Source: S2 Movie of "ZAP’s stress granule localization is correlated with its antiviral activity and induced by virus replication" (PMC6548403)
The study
The authors use human U2OS osteosarcoma cells and Sindbis virus to ask where the antiviral protein ZAP sits inside the cell, what signals affect its recruitment to stress granules (cytoplasmic bodies of stalled translation complexes), and how this relates to its antiviral activity.

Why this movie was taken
It tests one candidate signal, the cytokine interferon beta, without virus. U2OS cells made by lentiviral transduction to express the short isoform of human ZAP tagged with GFP (green; shows where the tagged ZAP is) were given recombinant IFN-beta (methods: 4070 units per mL). Single panel, GFP channel only, live time-lapse; methods list a 20x objective. The caption says one image every 30 min for 15 h, but the file has 46 frames, which would fit 20 min steps over 15 h or 30 min steps over 22.5 h, so the true timing is unsure. No clock or scale bar is visible in the first and last frames.

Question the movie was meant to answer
Does adding IFN-beta change the distribution of ZAP-GFP within the cells, and if so, when and how?

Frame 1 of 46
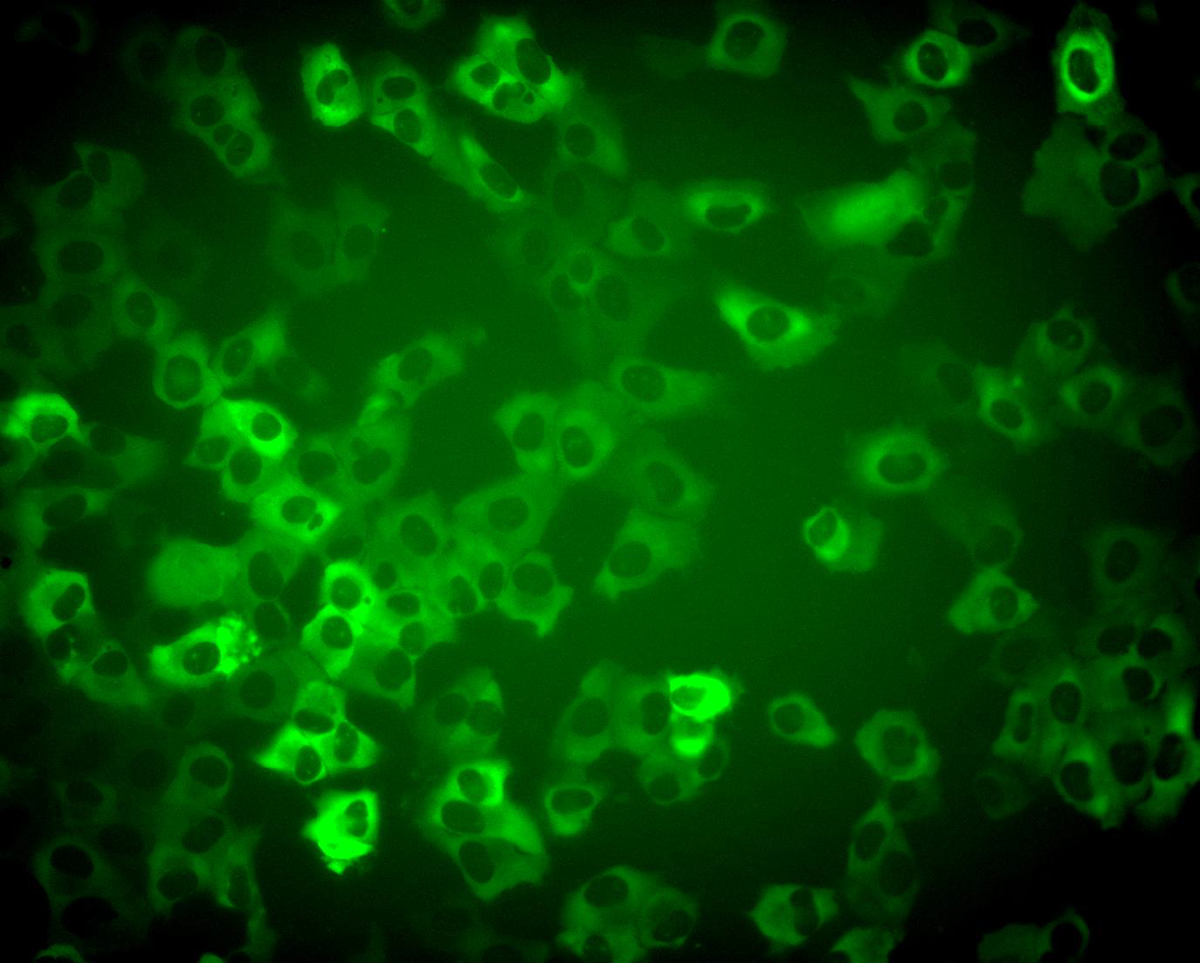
These U2OS cells hold the tagged short isoform of ZAP in the cytoplasm, where it can meet viral RNA. From other work, ZAP binds CpG-rich RNA through its zinc fingers, then blocks its translation and promotes its decay with cofactors such as TRIM25. The short isoform lacks the long form's C-terminal lipid anchor, so it is mainly cytosolic, and it can join stress granules when translation initiation stalls. IFN-beta signals through its receptor and JAK-STAT to switch on antiviral genes over hours, including PKR, which can stall translation but normally needs double-stranded RNA to be activated. The experiment asks whether this signal alone, without virus, can move ZAP into granules.

At the start, ZAP-GFP is spread smoothly through the cytoplasm of nearly every cell and largely kept out of the nuclei, which appear as dark ovals; some contain a faint inner spot. Expression varies widely between neighbours, probably because of differing lentiviral integrations. One strongly expressing cell already has bright clumps on one side of its nucleus. These could be granules, overexpression aggregates or blebs, and GFP alone cannot tell them apart. As an exception present from the outset, they cannot be taken as an interferon response. The population baseline is diffuse.

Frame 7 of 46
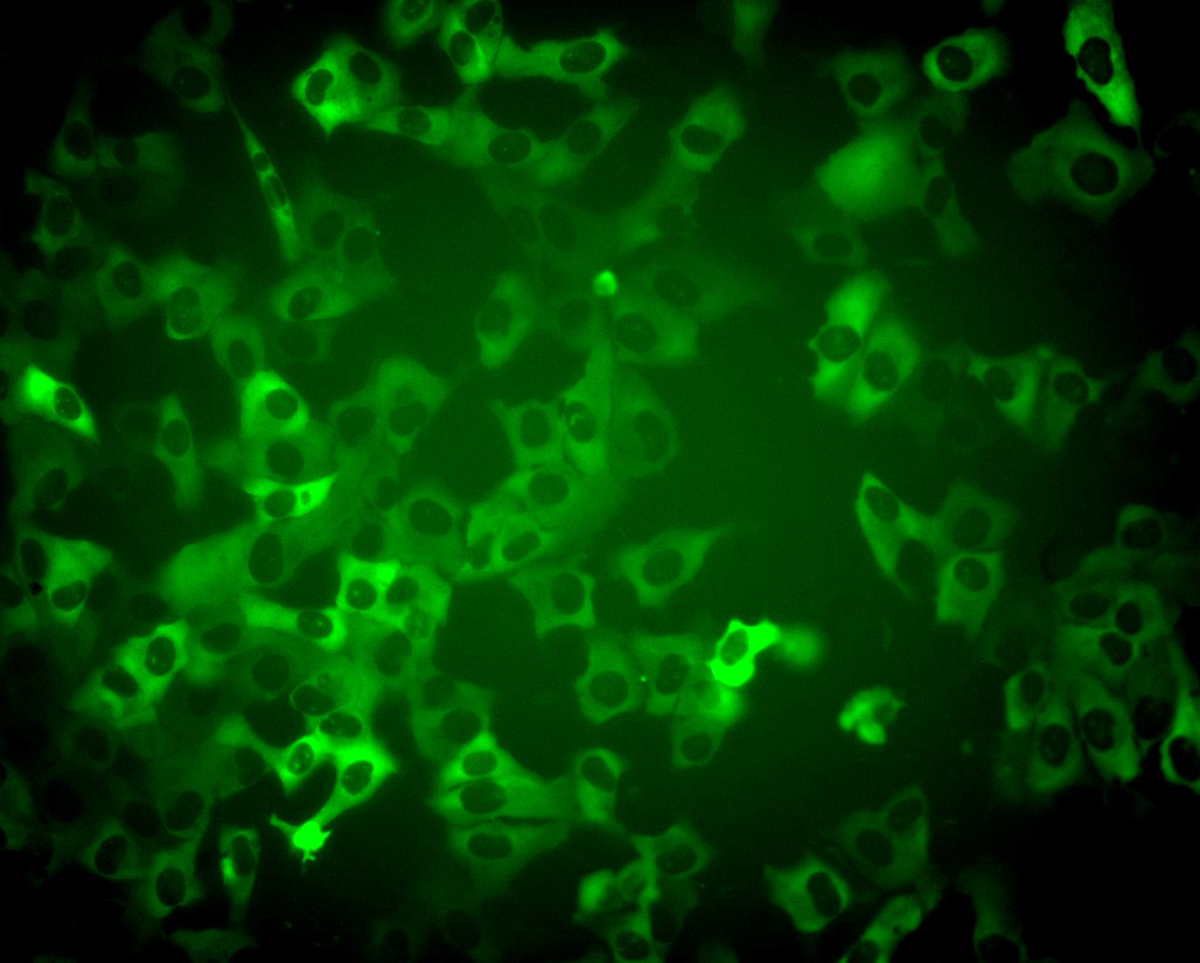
ZAP stays dispersed in the cytosol over the first two to three hours of interferon (depending on the true interval). In nearly every cell ZAP-GFP remains smooth around a dark nucleus, with no spreading wave of puncta. In other cells JAK-STAT signalling starts within minutes, so if the receptor is responding here, that signal alone is not enough to move ZAP so far. Interferon-induced proteins may still be accumulating.

The clumps noted at the start do not look like stress granules: by the next frame a smooth, bright, rounded body occupies their place beside the nucleus, and it then fades from view. They were more likely surface blebs, perhaps of an overlying rounded cell.

Meanwhile the cells crawl and stretch. A few round up or shrink into compact bright bodies, where thickness concentrates the signal. One near the lower edge fills evenly, then a pair sits there, suggesting division; the shrunken or lobed ones may be dying. Without an untreated control, neither can be blamed on interferon.

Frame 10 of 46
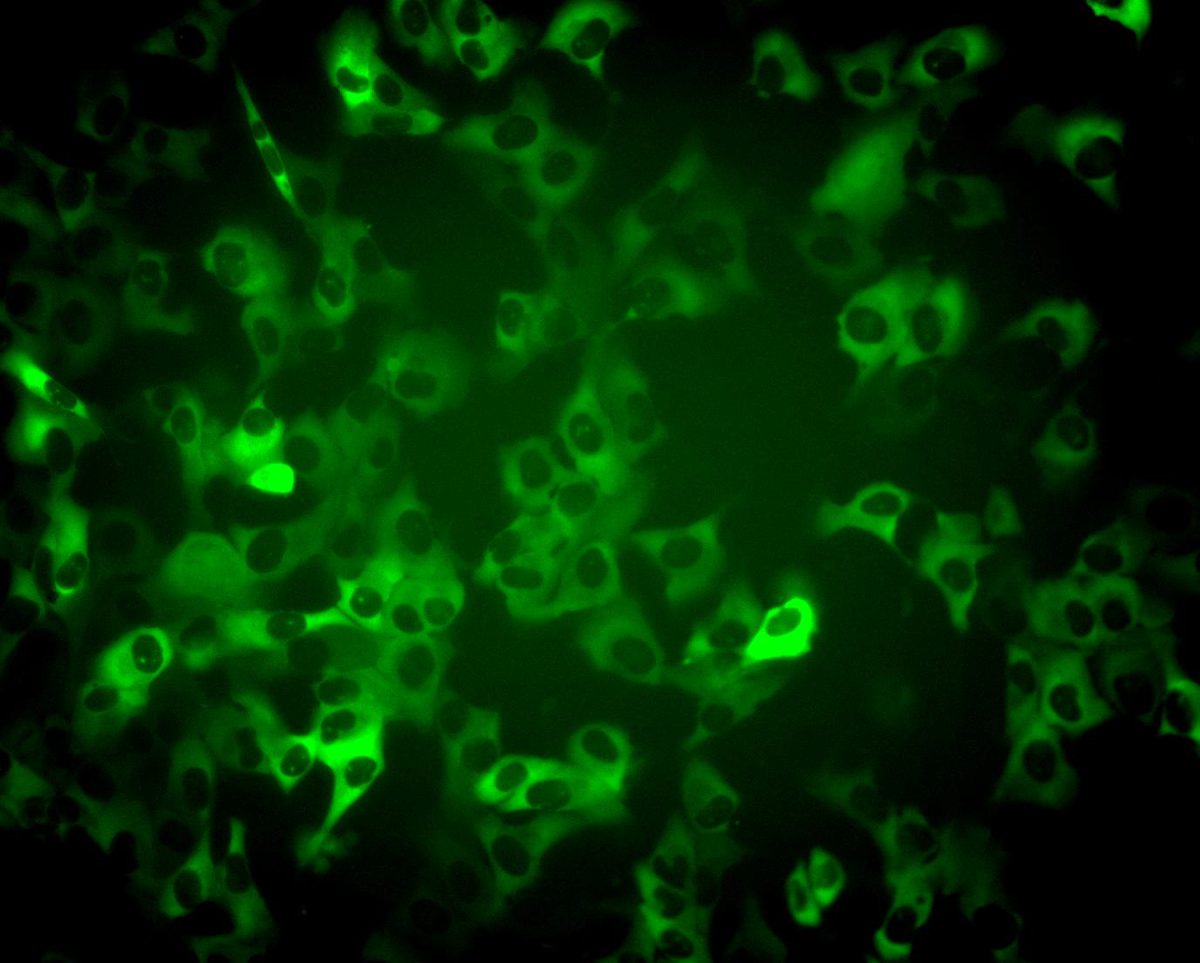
ZAP remains dispersed in the cytosol about three to four and a half hours into interferon, with smooth signal around dark nuclei and no spread of cytoplasmic granules. By this stage many interferon-stimulated proteins are accumulating in other cell types, so even this later phase is not visibly moving ZAP. The faint spots inside some nuclei persist from the start and are in the wrong compartment for stress granules.

One cell near the lower edge divides: its dark nucleus is lost as it rounds into an evenly filled ball, then two daughters appear, each excluding ZAP from a nucleus. The nuclear envelope probably broke down, let ZAP mix through, and re-formed, so at least some treated cells still cycle.

Elsewhere, the lobed cell rounds and drifts out of focus, probably detaching, and a compact bright body leaves only faint remnants, suggesting death. A strong expresser on the left contracts until its nucleus is hidden; mitotic rounding and dying are both possible.

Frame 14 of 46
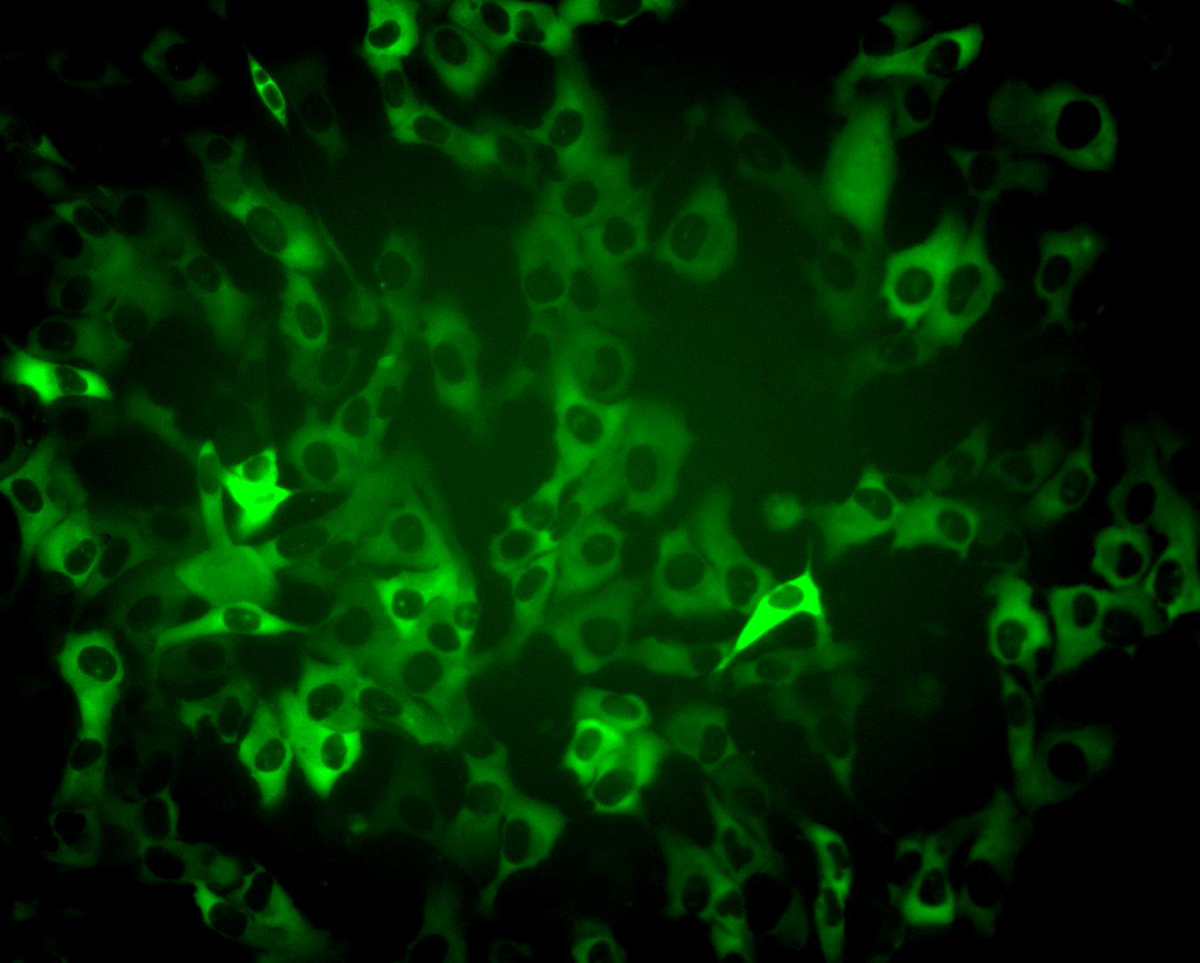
ZAP stays dispersed in the cytosol, now roughly four to six and a half hours into interferon: the signal is still smooth around dark nuclei, with no spread of granules. If interferon-induced proteins such as PKR are accumulating here, their presence alone does not visibly push the tagged ZAP into stress granules. The faint intranuclear spots persist.

The contracted strong expresser on the left was not dying, as I had allowed. It flattens again, a slit-like nucleus reappears faintly, and it extends angular processes beside its bright neighbour. I see no clear pair of daughters, so temporary retraction fits better than mitosis. The two daughters near the lower edge also re-spread and elongate, while the brightest cell stretches into a tapered, probably migrating shape. ZAP stays smooth through this reshaping.

Two broad cells show no dark nucleus throughout. They remain spread, which argues against mitosis; ZAP may enter their nuclei, or out-of-focus cytoplasm may hide them.

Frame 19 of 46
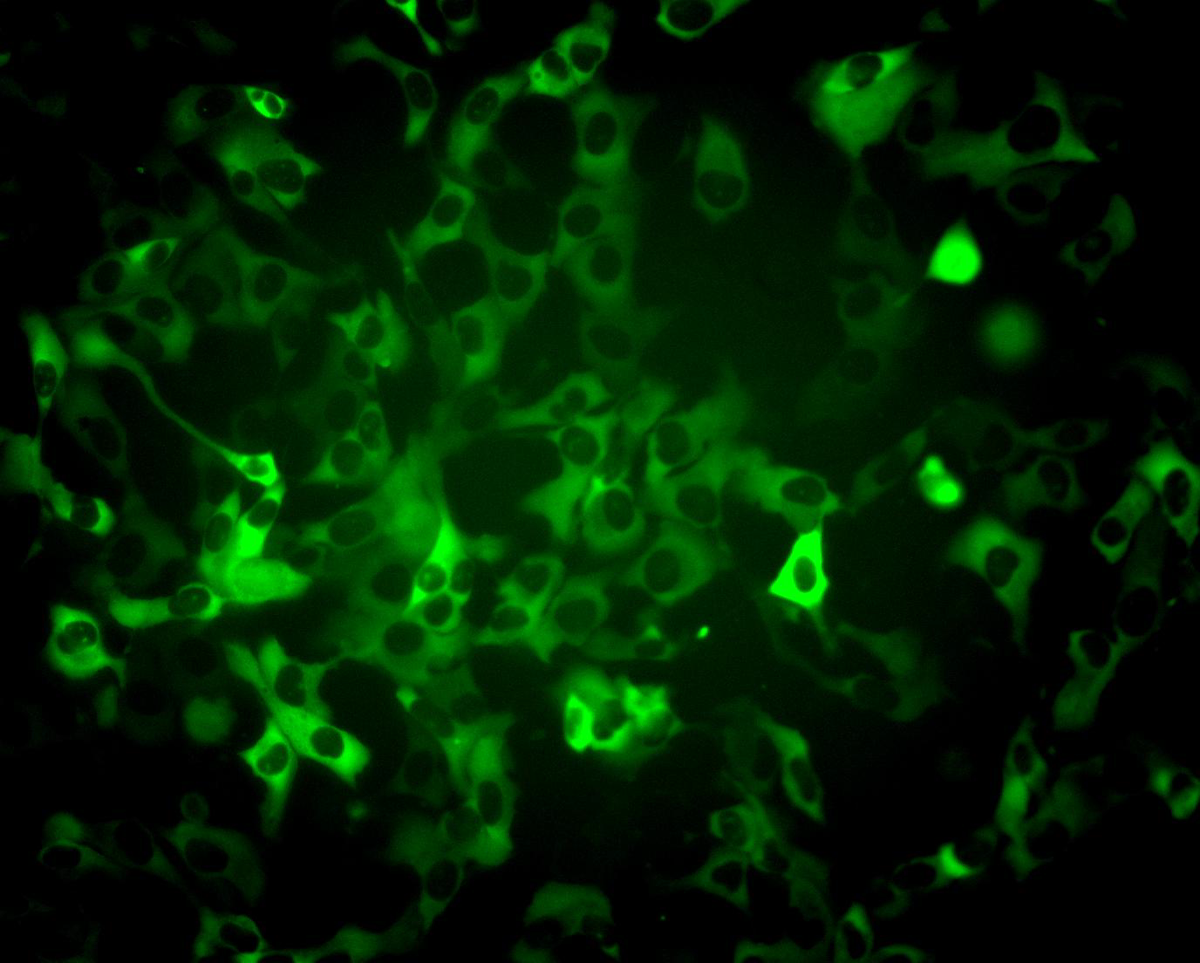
ZAP-GFP remains cytosolic at roughly six to nine hours of interferon: most cells keep smooth signal around dark nuclei, with no spreading stress granules. This weakens the idea that accumulating interferon-induced proteins only needed a little more time to move it.

Some cells contract and bleb. One of the bright upper-right pair collapses into a lobed body, then becomes a blurred ball, probably dying and lifting off; its partner later rounds up abruptly, fate still unclear. On the left, another cell briefly shows bright knobs around its edge before becoming a smooth, blurred mass. That sequence fits membrane blebs filled with cytosolic ZAP better than granules, and supports the bleb reading of the first clumps. Without a control, interferon cannot be blamed.

Migration continues. The brightest cell retracts its tapered tail, leaving a small bright piece behind, probably a shed cytoplasmic fragment. A left-hand cell draws out a long, thin process, with ZAP evenly filling it.

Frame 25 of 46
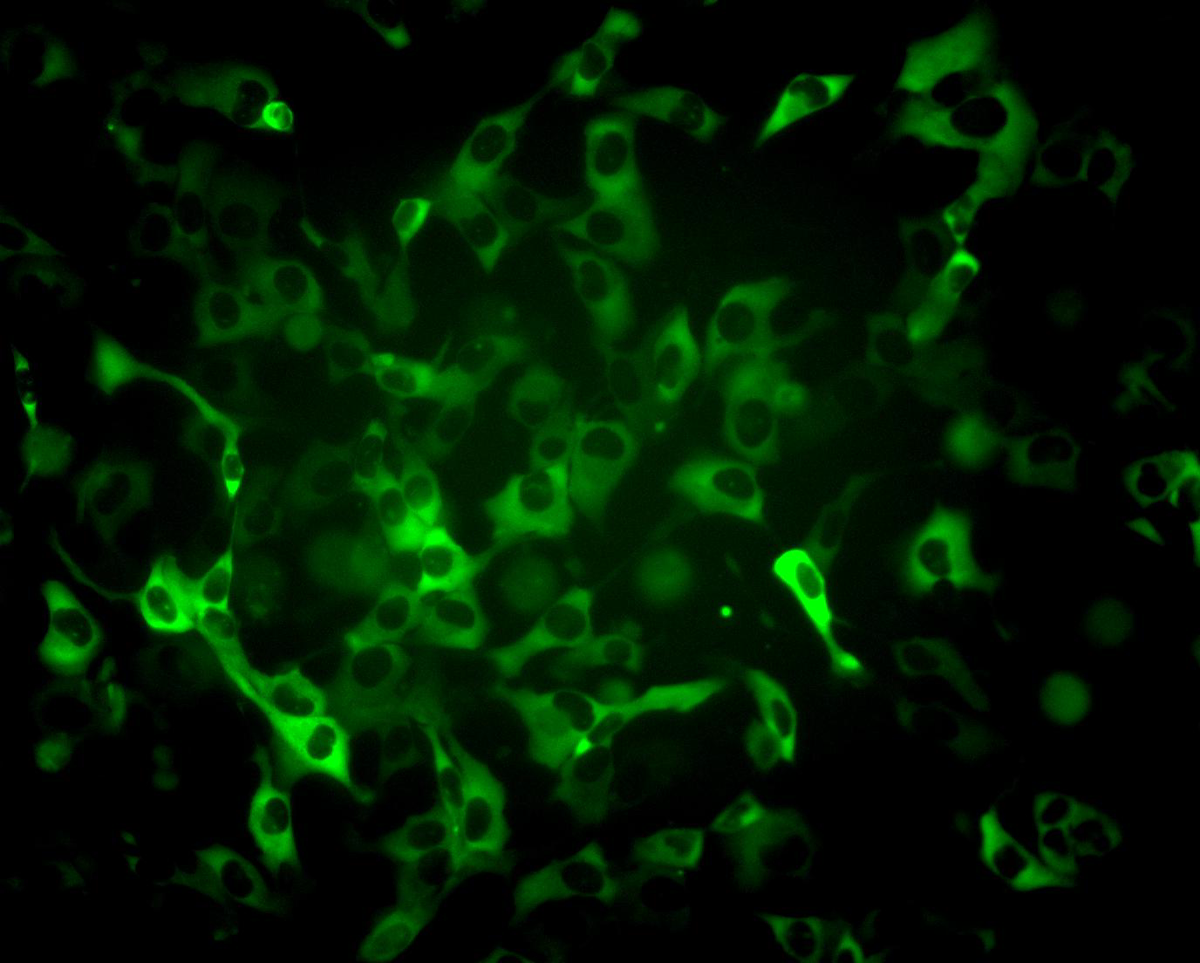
ZAP-GFP is still cytosolic at roughly 8 to 12 hours of interferon: the spread cells keep smooth signal around dark nuclei, and no stress granules appear. What changes is the state of the cells.

The upper-right cell whose fate was unclear was in mitosis: it splits into two daughters that regain ZAP-excluding nuclei and re-spread. A central cell also rounds, divides and flattens, so treated cells still cycle, with ZAP diffuse in the daughters.

Other cells are lost. Several become blurred balls, probably lifting off, and one at the left edge blebs first. The broad, nucleus-less cell in the left cluster stays bright, then abruptly leaves only a faint, speckled remnant. Membrane rupture releasing soluble ZAP would fit, though detachment is possible. Without a control, interferon cannot be blamed.

The bright, lobed patch in the lower centre is not stable granules: it smooths as cells there flatten and extend a long process. The brightest cell elongates too, with ZAP filling its tail and tip.

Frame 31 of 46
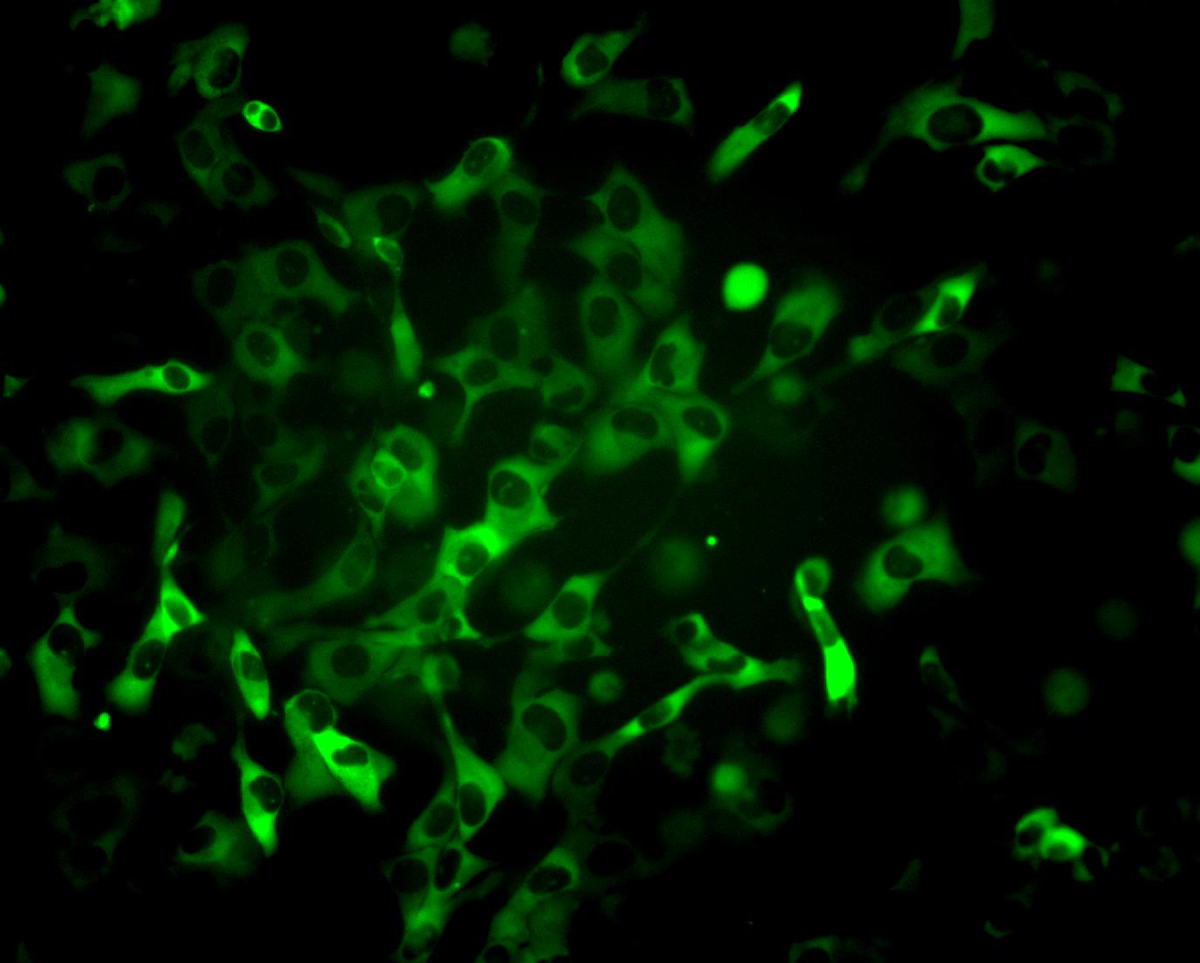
ZAP-GFP remains cytosolic at roughly 10 to 15 hours of interferon: spread cells keep smooth signal around dark nuclei, with no stress granules. That is ample time for interferon-stimulated proteins to build up in other cells, so a slow move of ZAP driven by interferon alone now looks unlikely.

The cells still divide. A lower-right cell rounds while a dark band still excludes ZAP, then fills evenly, which fits nuclear envelope breakdown, and later splits. A left-central cell does the same faster, and its daughters regain ZAP-free nuclei. Near the centre another cell has just become a bright, even ball, probably entering mitosis.

The left-hand cell with the long process draws its nucleus toward the broad end and shortens into a compact spindle, while the bright cluster below it comes apart, suggesting migration with loosening contacts. A lobed remnant at the lower left condenses into small bright pieces, probably a dying cell's fragments and not granules. Without a control, interferon cannot be blamed.

